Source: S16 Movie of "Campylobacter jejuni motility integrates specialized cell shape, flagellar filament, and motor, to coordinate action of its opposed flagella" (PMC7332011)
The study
The authors label the flagella of C. jejuni 81-176, a bacterium with one flagellum at each pole, and use high-speed fluorescence video to ask how the two opposed flagella work together and what cell shape and the two flagellins, FlaA and FlaB, contribute.

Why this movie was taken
It is part of the work on the two flagellins. The cells have normal flaA and a flaB altered to carry a cysteine (flaB S398C), so only FlaB takes the dye. FlaB was already known as the minor flagellin, made before FlaA and placed nearest the cell. Green: DyLight 488 maleimide on FlaB. Red: FM 4-64 membrane stain, showing cell bodies. Cells swim in high-viscosity medium (broth with methylcellulose; concentration for this movie not stated). Single two-colour panel, 16.6 × 32.9 µm, stated to cover 3.00 s; no clock or scale bar seen in the frames supplied. The methods give 2.5 ms per frame for free swimming, which does not match 600 frames in 3.00 s, so the frame interval is unsure.

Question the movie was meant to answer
Where is labelled FlaB seen on the cells, and how are the labelled filaments positioned relative to the cell body during swimming?

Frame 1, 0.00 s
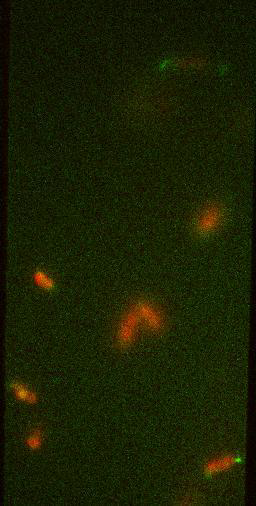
Each *Campylobacter jejuni* cell is a short helical rod with a rotary motor and a helical filament at each pole. Two opposed filaments pushing outward would work against each other. In other polarly flagellated bacteria, a filament can wrap back around the body, and if the leading filament does so here, both could drive the cell the same way. Each filament is built from the base outward, with FlaB first and then FlaA making up most of its length. Only FlaB carries the dye here, so the signal should mark the base of each filament while the FlaA portion stays dark. The test is whether FlaB projects beyond a pole or folds back over the membrane-stained body.

At this moment FlaB is concentrated at or near cell ends. One dim cell has FlaB patches off both ends, as expected for a flagellum at each pole. Another, near the lower edge, has a compact bright FlaB spot just beyond one pole and a weaker signal by the other. Several bodies show FlaB signal overlapping the membrane stain, which could be wrapped filament, a filament seen end-on, or defocused light. The large bent body is blurred and could be a cell in division or two touching cells. A single frame cannot show which cells are swimming, or which pole leads.

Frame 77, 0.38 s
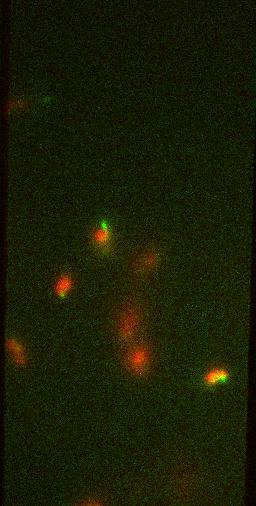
The dim cell swims with both labelled filaments pointing outward, so it is not wrapped over its FlaB part. It runs about 11 µm along its long axis by 0.38 s, while a neighbour only turns nearly in place. A wavy FlaB segment of 1–1.8 µm keeps extending ahead of its leading pole and changes shape, and a second trails behind. Both filaments probably rotate, but the leading one is not folded back; only its dark FlaA end could be. Here FlaB reaches well beyond a basal spot.

A cell that comes into focus partway through shows the opposite arrangement and gives good support for wrapping. As it advances, FlaB streams behind its rear pole, while at the front FlaB lies against the body, along one flank.

Another cell swims toward the bent body, then by 0.26 s backs out along its axis without turning round. Its FlaB spots remain close to both poles. Both motors probably switched rotation, swapping the leading and trailing poles, but these short segments do not show any filament unwrapping or rewrapping.

The bent body now looks like two cells overlapping at different depths, not one dividing cell, because its halves move and defocus separately.

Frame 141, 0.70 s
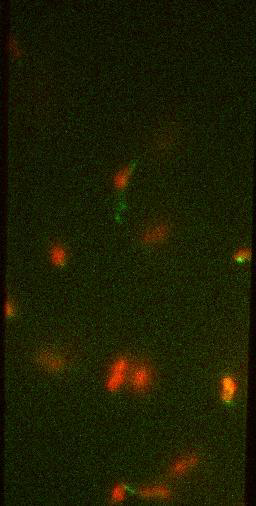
The central cell unwraps a filament as it reverses. While it travels away from its bright FlaB tip, FlaB crosses the body obliquely at 0.46 s, as a filament coiled round it would. At 0.49–0.50 s, as the cell stops, a FlaB segment swings off the flank. By 0.53 s a FlaB hook stands off the opposite pole, and it lengthens into a wave of 1.7–2 µm. Over the same time FlaB signal on the body falls by about half relative to the membrane stain, so FlaB has left the body rather than merely come into focus. The cell then runs over 5 µm in the opposite direction without a U-turn, the former front filament now streaming behind as a pushing helix would. The body is blurred for part of the switch, so the path of each filament is not fully resolved.

The former rear FlaB segment is now in front. It is short, about 0.6 µm beyond the pole, and still projects ahead. It may be the base of a filament whose unlabelled FlaA portion folds back unseen.

The length of the trailing signal again shows that FlaB can extend well beyond a basal spot. The overlapping pair now lies side by side, confirming two cells.

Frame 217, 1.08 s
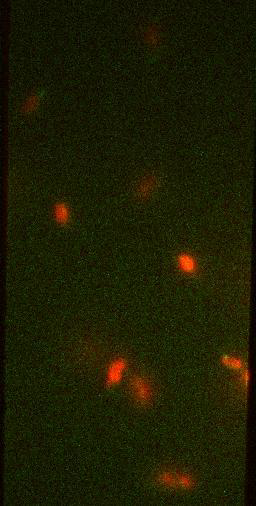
The central cell keeps the arrangement it adopted after reversing: FlaB streams wavily behind the rear pole, and a short segment still projects ahead at 0.77 s. It covers about 7 µm by 0.89 s on a nearly straight path, so this is a stable running state. Its later dimming and smaller steps suggest it is leaving the focal plane, so they need not mean slower motors.

A second cell enters from the side and reverses. It advances until 0.83 s, then backs away by 0.89 s with its body tilted differently but no U-turn. FlaB stays in short patches at both poles, brighter at the new trailing pole at 0.89 s. Both motors have probably switched rotation, with any FlaA unwrapping invisible. Its FlaB looks much shorter than the central cell's, so labelled length may vary, though focus could contribute.

A third cell, entering at 0.83 s, carries FlaB along its flank and beyond its rear pole at 0.89 s. Wrapping is possible, but overlap alone cannot prove it.

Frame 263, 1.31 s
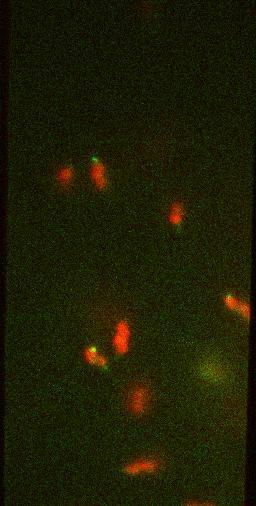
The clearest cell so far for the wrapped-front arrangement crosses the lower half at nearly constant heading, covering about 9 µm after 1.16 s. A bright FlaB spot stays at its leading pole, against the body, with a weaker FlaB patch along the flank, while a short segment trails behind the rear pole. That fits a front filament folded back and a rear one pushing, both driving the cell the same way. The spot could also be an unwrapped base seen foreshortened, and the dark FlaA portion cannot confirm its path.

Two other cells appear to reverse without turning. One swims about 4 µm with FlaB trailing, stalls at 1.24–1.27 s, then backs up slightly, putting that FlaB in front; this small step may only be the start of a reversal. Another enters from the side with compact FlaB at its leading pole, then by 1.31 s withdraws with the same pole still facing inward, so that FlaB now trails. It does not visibly lengthen, so no unwrapping is resolved.

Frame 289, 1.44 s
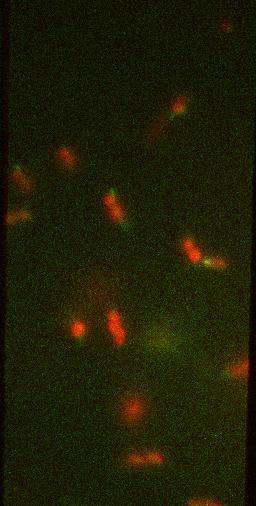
FlaB now sits at the front of several moving cells, as expected if each leading filament has its base at that pole. One cell advances steadily about 2.5 µm with a short FlaB segment at, and at times just ahead of, its leading pole. Another enters from the side with bright FlaB at its front, then slows beside it; contact is uncertain because they may lie at different depths.

The best wrapped-front candidate changes most. It advances about 2 µm until 1.38 s, then nearly stalls as its body shortens in view, probably by tilting out of the focal plane. Its front FlaB lay against the body at 1.31–1.33 s but projects beyond the pole at 1.36 and 1.40–1.42 s. This weakens the earlier reading that its labelled front segment was folded back. Rotation of a tilted base or unwrapping before a reversal could explain the change, but no reversal follows yet. The unlabelled FlaA portion could still wrap unseen.

The side-entering cell that was backing out has left the field, confirming its reversal.

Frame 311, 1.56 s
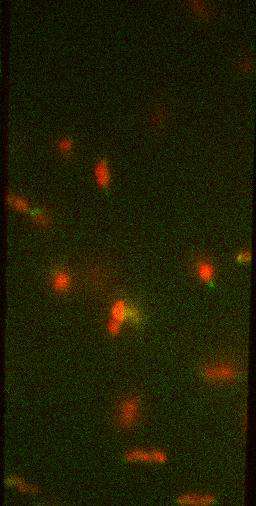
Motor reversals now show up in several cells. The upper-central cell makes the clearest one: it moves toward one pole until 1.46 s, pauses at about 1.48 s, then backs up nearly 3 µm without a U-turn. FlaB projects from its rear pole before the switch. By 1.52 s that same segment leads, still projecting, while a fainter one trails. Its labelled base therefore does not visibly fold back, although the dark FlaA beyond it could.

The side-entering cell beside its neighbour backs out about 2 µm, so its bright FlaB now trails; their separation argues against adhesion. The wrapped-front candidate does not reverse. After its near-stall it moves on about 3 µm in the direction it was already going, with the same pole in front and faint FlaB behind at 1.43–1.46 s. The spot that stood off its front pole was therefore probably a tilted filament base, not the first step of unwrapping before a reversal.

The diffuse FlaB haze sharpens as it reaches a central body. It is probably another cell rising into focus, and shows how overlap can mimic wrapping.

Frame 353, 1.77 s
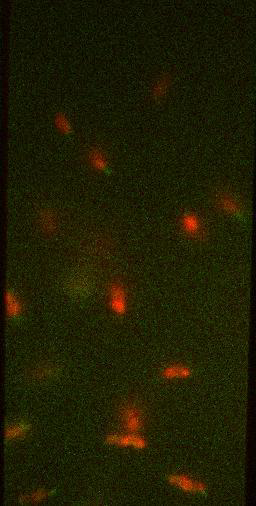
The haze of FlaB at the central body proves to be a different cell. It passes over the body by 1.59–1.63 s, then continues out the other side and defocuses, while the body barely moves. The overlap was depth stacking, not a wrapped filament.

Elsewhere, FlaB marks both leading and trailing poles. The wrapped-front candidate, now left of centre, levels into the focal plane and swims about 3 µm toward the side by 1.66 s, with FlaB projecting behind its rear pole, as a pushing filament would. The cell below and to the right covers nearly 3 µm with a small FlaB tip at its front at 1.63 and 1.70–1.73 s, so its labelled base does not visibly fold back.

The upper-central cell moves away from its FlaB-bearing pole, fades, then probably backs up by about 1 µm by 1.73 s with FlaB still projecting.

A long cell near the bottom shuttles along its axis: it backs up a little under 1 µm by about 1.68 s, then goes forward about 1.5 µm by 1.76 s. Its motors have probably switched twice, although no FlaB filament is resolved on it. Its tilt also changes between frames, as expected if the helical body counter-rotates against the filaments.

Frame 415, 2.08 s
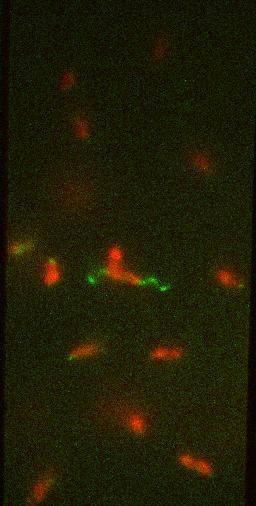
A newly entering cell repeats, in sharper focus, what the dim cell did at the start: it runs with its labelled leading filament pointing ahead. Its front FlaB appears at the side first, and the body follows by 1.92 s. The cell swims about 7 µm by 2.08 s, with wavy FlaB extending nearly 2 µm in front of the leading pole and a second FlaB filament behind the rear pole. Both change shape between frames, as rotating helices would. The rear filament is probably pushing; the front one could be opposing it weakly, or turning the other way to pull. A dark FlaA end could still fold back, but the visible FlaB does not. The long FlaB on both filaments may matter: in *Shewanella putrefaciens*, a longer segment of the basal flagellin makes wrapping rarer (PMC6299084).

The T-shaped overlap at 2.08 s is this cell passing the central one, not branching.

Lower down, a cell reverses twice without a U-turn: it advances until about 1.90 s, backs up nearly 3 µm by 2.00 s, then advances about 2 µm by 2.08 s, with FlaB at its trailing pole.

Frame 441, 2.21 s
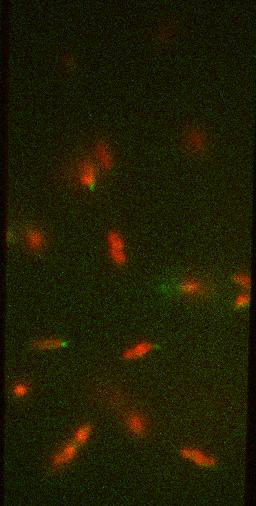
The running cell keeps both filaments extended for as long as they can be followed. It covers about 4 µm more, clearing the central body and confirming their overlap. Its front FlaB projects sharply until about 2.15 s; then that end tilts out of focus, but a FlaB haze stays ahead of the body. The FlaB is therefore still in front and has not folded back. The whole run is about 11 µm since it entered, so extended filaments are a lasting state here and not a passing one. Its rear FlaB bends sharply from the body axis and changes from zigzag to arch by 2.19 s, as expected of a rotating helix, before defocusing too. Thrust from the two ends must be unequal, or the cell would not advance.

The lower-left cell has reversed again and now runs about 2.4 µm with faint FlaB in front; by 2.19 s FlaB sharpens at its rear pole instead. Tilt probably reveals one pole's base, then the other's, rather than FlaB moving. Its neighbour, swimming the same way, likewise shows trailing FlaB from 2.19 s.

Near the bottom, an entering cell advances about 3 µm and appears long with a narrow waist. It may be nearing division, or be a helical body or two aligned cells.

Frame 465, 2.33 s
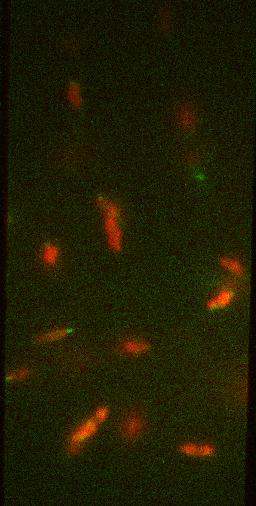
The long, waisted body near the bottom is two cells swimming in file, not one cell nearing division. Its front half turns independently and opens a gap at 2.25–2.29 s, with FlaB extending from its rear pole into that gap. The rear cell then catches up, and by 2.33 s the pair again looks like one rod. FlaB lying over a body here could therefore belong to its neighbour.

The upper-central cell makes a similar false join: it runs about 3 µm, reaching the central body by 2.27 s. FlaB marks its leading pole at 2.21 s, but afterward shows mainly at its rear.

The lower-left cell barely travels, yet its polar FlaB swings to either side of the body axis, probably as a tilted filament base rotates.

At the side, the defocusing runner keeps FlaB behind it, consistent with pushing. A cell entering there advances about 1.4 µm with FlaB at its leading pole and along its flank; wrapping is possible, but the runner's haze overlaps it.

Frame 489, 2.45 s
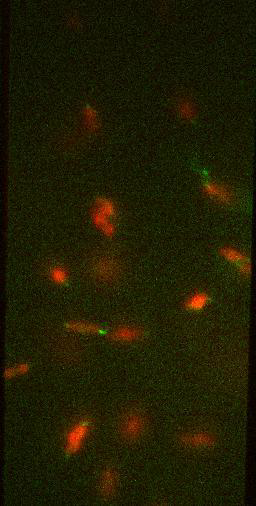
Another cell now runs with its labelled leading filament pointing forward, a third case after the dim cell and the earlier runner. At the upper side, this cell rises into focus and swims about 2.8 µm. FlaB projects ahead of its front pole at 2.35–2.37 s, then blurs but stays ahead as a haze through 2.45 s, while wavy FlaB sharpens behind its rear pole. The body is probably tilting, bringing each pole into focus in turn, rather than FlaB moving between poles. The front FlaB does not fold back visibly; dark FlaA still could. As in the other two cells, FlaB is long, with a rear wave approaching 2 µm.

The lower-left cell, nearly stationary before, runs about 2 µm with compact FlaB leading. Its body tilt alternates and this FlaB flickers, as expected if the helical body counter-rotates against its filaments. By 2.45 s it meets its neighbour end to end in projection, placing its FlaB between two bodies.

The central false join now opens into two offset cells. In the bottom pair, the front cell fades, probably defocusing, leaving one body with FlaB at its upper pole.

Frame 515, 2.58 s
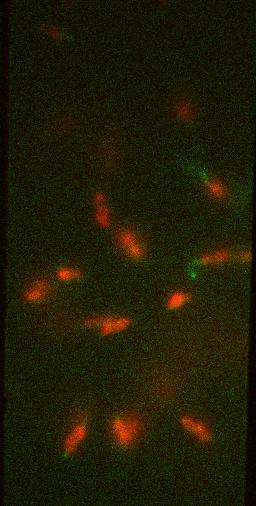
Two filaments pushing against each other may now be stalling the upper-side cell. After its earlier run its body stays almost in place, while wavy FlaB about 2 µm long changes shape behind it and a FlaB haze persists ahead. Opposed, unwrapped filaments could cancel thrust, but the shortened body also suggests swimming in depth.

Below it, a cell moves inward from the side about 1.7 µm after 2.49 s with long, bent FlaB projecting ahead of its leading pole. It is probably the earlier runner coming back: that cell's dim body and trailing FlaB had only just reached this edge at 2.44–2.46 s, where they merge with another body. If so, it has reversed, and the filament that trailed now leads without yet folding back. A second body in line hides the exact handover.

Left of centre, a cell rises into focus nearly end-on, with FlaB overlying its body at 2.47 s. As it levels and runs about 3.6 µm past a neighbour, FlaB emerges behind its rear pole at 2.51–2.53 s, as a pushing filament would. Foreshortening, as well as wrapping, can therefore produce such overlap.

The central pair separates as one cell swims away. The lower-left pair overlaps, and its junctional FlaB fades.

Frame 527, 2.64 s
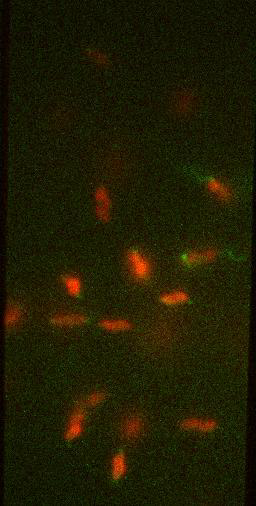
The inward-moving cell begins to wrap its leading filament. It advances about 1 µm as the body behind it leaves the field, which shows that FlaB at both poles belongs to this one cell. Its front FlaB is a hook and then a crescent ahead of the pole until about 2.62 s. By 2.63–2.64 s it becomes compact and lies on the body, and FlaB signal over the body nearly doubles relative to the membrane stain, while wavy FlaB appears behind. Folding back of the leading filament would do this within a few hundredths of a second; tilt could mimic it in so short a view.

The upper-side cell still barely moves although its rear FlaB keeps changing shape and a FlaB haze remains ahead. Its body is less foreshortened by 2.64 s, which makes opposed thrust more plausible than swimming in depth, without proving it.

The lower-left overlap opens as one cell withdraws about 2 µm without turning, with FlaB behind it at 2.62 s. This is probably a reversal, if it is the cell that approached.

Near the bottom, one cell swims about 2 µm out of an overlap, with faint FlaB at both ends; its partner stays blurred.

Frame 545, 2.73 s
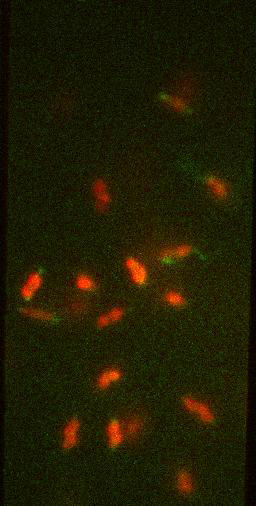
The inward-moving cell now swims wrapped at the front. Its leading FlaB, which projected ahead before 2.63 s, stays on the body in every later view: along the leading half at 2.65 s, then as an oblique band that shifts along the body and from flank to flank. FlaB signal over the body holds well above its level before the fold, so this is not one lucky angle. Wavy FlaB reappears behind as the cell advances about 1.6 µm. A front filament coiled round a rotating body, with the rear one pushing, would look like this; tilt alone would not keep it there. Speed is about the same as just before wrapping.

The upper-side cell makes a useful contrast: its FlaB keeps undulating behind it, with haze still ahead, and it makes almost no progress. At the top, another cell runs nearly 6 µm with small FlaB patches at both poles by 2.73 s.

Near the bottom, the cell that left the overlap stops at about 2.67 s and backs up roughly 2.5 µm without a U-turn, so its motors probably switched. The lower-left cell keeps withdrawing with FlaB trailing, supporting its earlier reversal.

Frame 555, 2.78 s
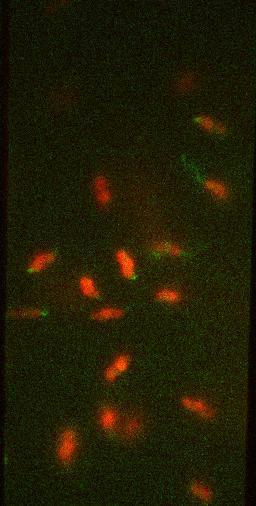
The inward-moving cell keeps the arrangement that best fits wrapping. Its front FlaB stays against the body, crossing it at 2.74 s and lying along its lower flank by 2.78 s, while a rear FlaB segment repeatedly projects. It advances only about 0.7 µm and its body dims, so wrapping is still not linked to faster swimming.

The length of visible FlaB is a poor guide to progress. The top cell runs another 2.6 µm with only a short FlaB segment at its rear pole and occasional signal in front, so unlabelled FlaA probably supplies much of the thrust. The upper-side cell hardly moves, although its rear FlaB changes from a hook to a wave over 2 µm long, as a rotating, tilting helix would.

Several cells near the centre and left move about 1–2 µm with compact FlaB trailing, fitting a pushing rear filament. One central body swings from end-on through several tilts with little travel, consistent with counter-rotation.

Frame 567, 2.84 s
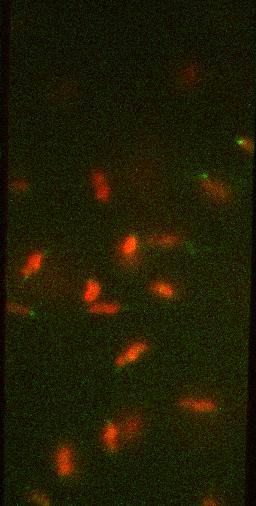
The upper-side cell now shows that apparent FlaB length depends on viewing angle and focus. Its rear wave of about 2 µm fades from 2.80 s and is a compact spot at the pole by 2.84 s, while the body dims and barely moves. The filament has probably tilted out of focus rather than wrapped. Even so, labelled length seems really to differ between cells: several cells followed in focus over many frames never show more than about 1 µm of FlaB, whereas this one, the runner and the central cell repeatedly show nearly 2 µm. The stall continues, cause unresolved.

The wrapping candidate loses its front FlaB: signal over the body falls to about its level before the fold by 2.81 s, while FlaB still lies behind the rear pole. The filament has probably left the body or turned away in depth; the body dims too, so the step itself is not seen.

The top cell runs another 2.6 µm, FlaB mostly trailing, and reaches the field edge. A cell entering at the lower left covers about 3 µm, with FlaB at its leading pole at first. Below centre, a cell advances about 1.3 µm with FlaB at its rear pole from 2.81 s while its body tilt varies, probably as the helical body counter-rotates.

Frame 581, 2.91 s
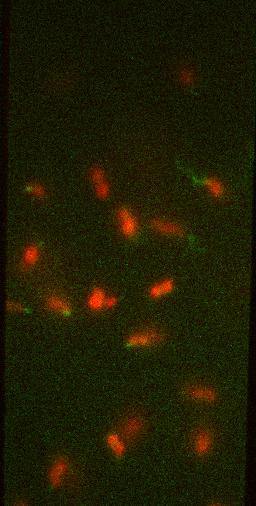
The upper-side cell's rear filament was tilted out of focus, not wrapped or shortened. From 2.86 s FlaB lengthens again from the pole, is hooked at 2.87 s, and by 2.90 s is a wave of about 2 µm, while the body sharpens but hardly moves. A rotating helix swinging back into the focal plane would do this. A faint FlaB haze is still present ahead of the front pole, so its leading filament probably remains extended too. Opposed thrust would fit the stall, though attachment to a surface is not excluded.

Trailing FlaB accompanies modest progress elsewhere. The central cell moves about 1.5 µm with FlaB at its rear pole from 2.86 to 2.88 s, and the cell below centre advances about 1.3 µm with FlaB behind, its body nearly flat from 2.88 s.

At the lower left, a cell rises into focus with compact FlaB at its leading pole, consistent with a filament base there. The wrapping candidate shows clear FlaB only behind its rear pole, and signal over its body stays low, so its front filament is no longer wrapped in any visible way. Two nearby cells overlap into a branched outline, probably by depth stacking.

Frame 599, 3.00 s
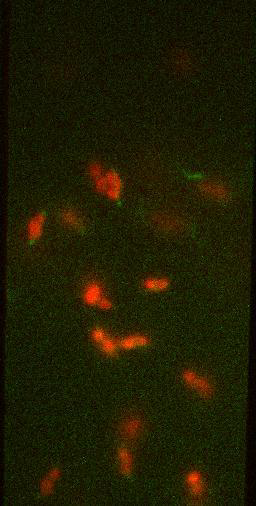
FlaB at both poles again accompanies forward swimming, without showing one fixed filament arrangement. The lower-left cell runs about 3.8 µm with compact FlaB at its leading pole and, at 2.94–2.95 s, more over its rear end. Neither end shows a long wave, so unlabelled FlaA probably extends the thrust-producing helices. The central cell advances about 2.5 µm with a FlaB spot just behind its rear pole, fitting a pushing filament's base.

The wrapping candidate barely moves; faint FlaB reappears ahead of its front pole at 2.94 s while rear FlaB persists and little FlaB lies over the body. Its front filament has probably come off the body, so wrapping lasted only about 0.2 s. Like the stalled upper-side cell, it now has FlaB extended at both ends and makes little headway. The upper-side cell remains stalled as its rear wave dims, hooks and re-forms, so its motor is probably still turning.

The branched pair keeps nearly the same arrangement throughout, so depth stacking is less certain than I suggested; attachment is possible. Overall, FlaB marks polar filament bases, short in most cells and near 2 µm in a few, and long FlaB can either project ahead or fold over the body.

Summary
*C. jejuni* swims with a rotary motor and a helical filament at each pole. A rear filament can push directly, but a front filament must wrap back, pull or idle if it is not to oppose it. FlaB marks the base of each filament while FlaA stays dark. In most cells it is a polar segment of about 1 µm or less; in a few it is a wave approaching 2 µm. Cells run several micrometres and swap leading poles without U-turns (0.49–0.54 s; 1.46–1.52 s; 1.90–2.08 s), probably by switching both motors. Rear FlaB often trails as a changing wave, as a pushing helix would. Front FlaB varies. In two cells it projected ahead throughout runs of about 11 µm (0–0.38 s; 1.88–2.19 s). The central cell carried it over the body, then shed it as it reversed (0.46–0.53 s). Another folded it back (2.63–2.78 s). One cell barely moved from 2.45 s to the end, with FlaB extended at both ends. Several apparent joins or wraps were cells passing at different depths (1.59–1.63 s, 2.08 s). The frame interval is uncertain, so speeds are too.

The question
The movie answers much of it. FlaB lies at or just beyond the poles, often both (0.00, 2.73 s), as expected for filament bases, but its length differs between cells (compact at 1.31 s, long at 0.60 and 2.08 s). Position during swimming takes two forms. Rear FlaB trails outward. Front FlaB either projects ahead, so the cell swims with both labelled segments extended (0–0.38, 1.88–2.19, from 2.35 s), or lies over the body as in wrapping (0.20–0.48, 2.63–2.78 s). Long FlaB is seen in both states, though three of the five long-FlaB cells were never seen wrapped. Compact FlaB cannot show the path of the dark FlaA, and tilt and overlap can mimic wrapping.

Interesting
1. Cells with long FlaB often keep the leading filament extended while they run (0–0.38, 1.88–2.19 s). FlaB may make the base stiffer and so harder to fold. In *Shewanella putrefaciens*, lengthening the segment of basal flagellin reduces wrapping (PMC6299084). The extended state is well supported, its cause is not: two long-FlaB cells did wrap. Labelling FlaA and FlaB in different colours, and scoring wrapping against FlaB length, would test it.

2. Wrapping and unwrapping can both be caught. One filament left the body during a reversal (0.49–0.53 s); another, probably on a cell that had just reversed, stayed extended for over 0.1 s and then folded back (2.63 s) without a clear change of speed. Wrapping may therefore lag the motor switch. Confidence is good for the fold, moderate for the lag, because the reversal happened at the field edge. Following fully labelled filaments through many reversals would measure the delay.

3. One cell nearly stalls while its rear filament keeps changing shape and FlaB haze persists ahead (2.45–3.00 s). Opposed thrust between two unwrapped filaments is one explanation; surface attachment or swimming in depth are others. The stall is fairly certain, its cause is not. Three-dimensional tracking, and mutants with one flagellum, could separate these.

